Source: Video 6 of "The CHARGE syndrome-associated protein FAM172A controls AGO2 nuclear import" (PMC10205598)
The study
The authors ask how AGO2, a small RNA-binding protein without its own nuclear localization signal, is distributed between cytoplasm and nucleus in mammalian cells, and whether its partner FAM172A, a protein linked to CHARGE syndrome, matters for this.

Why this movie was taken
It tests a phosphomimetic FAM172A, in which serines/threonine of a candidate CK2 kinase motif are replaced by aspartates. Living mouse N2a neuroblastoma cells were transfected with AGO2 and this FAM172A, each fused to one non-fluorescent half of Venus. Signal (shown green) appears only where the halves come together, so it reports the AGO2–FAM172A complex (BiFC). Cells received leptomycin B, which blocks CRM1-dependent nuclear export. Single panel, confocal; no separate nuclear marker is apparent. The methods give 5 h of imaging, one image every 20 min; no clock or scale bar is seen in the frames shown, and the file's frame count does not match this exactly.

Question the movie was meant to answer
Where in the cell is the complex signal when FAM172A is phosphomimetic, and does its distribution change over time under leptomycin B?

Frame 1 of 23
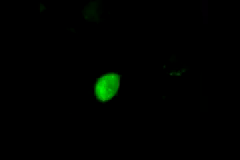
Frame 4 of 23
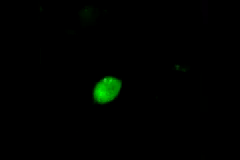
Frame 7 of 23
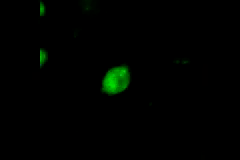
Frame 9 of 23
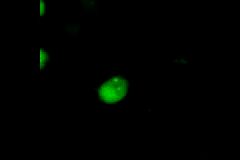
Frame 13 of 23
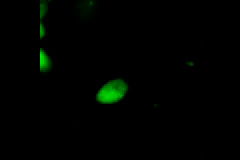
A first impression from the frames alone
Compartment contrast rises because the weak zone loses complex, not because the mass gains it. Seen: contrast rises from about 1.3- to 2.3-fold (earlier notes), while the mass ends about as bright as it began and the weak zone loses nearly half its signal. The cell's projected area also looks somewhat smaller at the end, so there is no obvious gain to balance the loss. Known: reassembled split Venus is essentially irreversible, so simple dissociation should not darken a compartment. Inference: if the mass is nuclear, cytoplasmic complex may be degraded or secreted while nuclear complex is protected, or import may be balanced by bleaching in the nucleus. Pure import under export block predicts a brightening nucleus. Section drift could mimic part of this, but contrast also rose while the cell kept its shape (frames 14-16, 18-19).

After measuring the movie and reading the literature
General fading may hide a nuclear gain
In the one measurable cell the bright zone ends about as bright as it began while the weak zone loses nearly half its signal, but two cells in a comparison movie fade as much without any redistribution, so the loss need not mean that complex is selectively destroyed in the cytoplasm.

What is missing comes first: there is no vehicle movie, bleaching control, z-stack, live nuclear marker or turnover experiment for this cell. The observation is therefore firmer than any cause.

The cell carries a split-Venus reporter of AGO2 bound to phosphomimetic FAM172A, with nuclear export blocked. In 1 of 1 measurable cell the strong zone reads 206 at the start and 213 at the end while the weak zone falls from 133 to 73; the whole cell loses 28% of its signal. Four estimators agree on the weak-zone loss and put the strong zone between -10% and +5%. The file has only 13 unique images, and the mass faded about 9% to frame 19, then brightened as the cell rounded and the mass changed side. Its final level is thus partly geometry.

That the mass did not brighten does not show that it gained no complex. In the phosphodead movie, under the same drug, 2 of 2 measured cells lose about 42% of their cytoplasmic signal by frame 23, and in the bright cell the nucleus dims too, with N/C 0.20 at the start and 0.22 at that frame. Loss as large as in the weak zone can occur with no redistribution. Against such fading a level mass would be a gaining one. In the wild-type movie (1 of 1 cell) the nucleus brightens from 128 to 231 while the movie's total stays within about 4%, so import can be seen directly when there is no fading.

Several measurements go against this reading. Fading appears in only 1 of 4 comparison movies: wild-type and NLS-mutant cells brighten, the CK2-inhibitor cell stays about level. The phosphodead ratio is noisy, 0.14-0.46. This cell's neighbours show no evident fading, and the published vehicle strip does not fade much by eye. I therefore put import plus general loss at about 60%, section change at 20%, selective cytoplasmic loss at 12% and display artefact at 8%.

The paper shows what appears to be this cell in Fig 5C and plots the rising ratio for 15 cells in Fig 5D. It reports the redistribution but plots only ratios, so which side moves is left open. The nearest opened precedent for cytoplasmic loss with nuclear protection is papillomavirus E2; nothing here tests it. What remains is a caution about reading absolute changes from a ratio. Interest is low.

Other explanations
1. Section and shape change alone, about 20%. For: single plane, mass jump and area loss at frames 19-21. Against: ratio already rose 1.56->2.39 by frame 19, before that step; the paper's mean N:C also rises with LMB for P+ (n=15, Fig 5D). Test needed: z-stack; cannot be run.
2. Selective loss of cytoplasmic complex with nuclear protection, about 12%. For: cell signal falls and the loss sits in the weak zone; few comparison movies fade. Against: 2 of 2 V5 cells fade, and in the bright one nucleus and cytoplasm fade together; the cytoplasmic mNLS complex in V2 (1 cell) gains signal. Those are other constructs, so not excluded. Test needed: cycloheximide with proteasome/lysosome inhibitors; cannot be run.
3. Display or file artefact as main cause, about 8%. For: clipped background and repeated frames. Against: the zone difference in grey levels nearly doubles (73->140), which a constant offset cannot give.
4. Mislabelled compartments, possible within any of these: no live nuclear marker; nuclear identity rests on the authors' arrowhead. The paper's P+ LMB mean at t0 is log2 about -0.35 (nucleus dimmer), whereas this cell's ratio is already 1.3-1.6, so it is atypical or its early mass is not purely nucleus (inference).

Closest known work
PMC10205598 (source; opened in targeted passages): nearest. Same assay and apparently the same cell; reports the N:C rise. Left over: which compartment changes in absolute terms, seen here in one cell and unexplained.
PMC3917445 (opened in targeted passages): nearest precedent for the mechanism. Papillomavirus E2 is ubiquitylated mainly in cytoplasm and Brd4-mediated nuclear retention lengthens its half-life. Differs: another protein, cycloheximide chase, no BiFC.
PMC7871415 (opened in targeted passages): correction of time-lapse fading by intensity scaling; a method, not this biology.
PMC10899759 (opened, word search only): AGO2 nuclear enrichment at high density in HCT116; no FAM172A or leptomycin passage returned.
PMC9759854 (not opened, abstract only): PSMC3 maintains AGO2 stability through USP14.

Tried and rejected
Automatic nucleus detection failed in V2 (background), in V5's dim cell and in V5 frames 16, 18 and 19; V5 was redone with hand-placed centres, which replaces those values. The dim V5 nucleus reads 0 (clipped), so only its cytoplasm counts. V5's last bright-cell cytoplasm value rises again (72, frame 25), where the cell meets the border. V1's 'tail cytoplasm' site lies near the thinning process late on, so its N/C of up to 4.4 is not used, nor is V1's darkest-disc value in a check. The top-cell reading in a check was contaminated by neighbours and that in a check only grazed the cell; neither is used. V3 and V8 not opened (five-movie limit). Fig 5C could not be measured numerically.

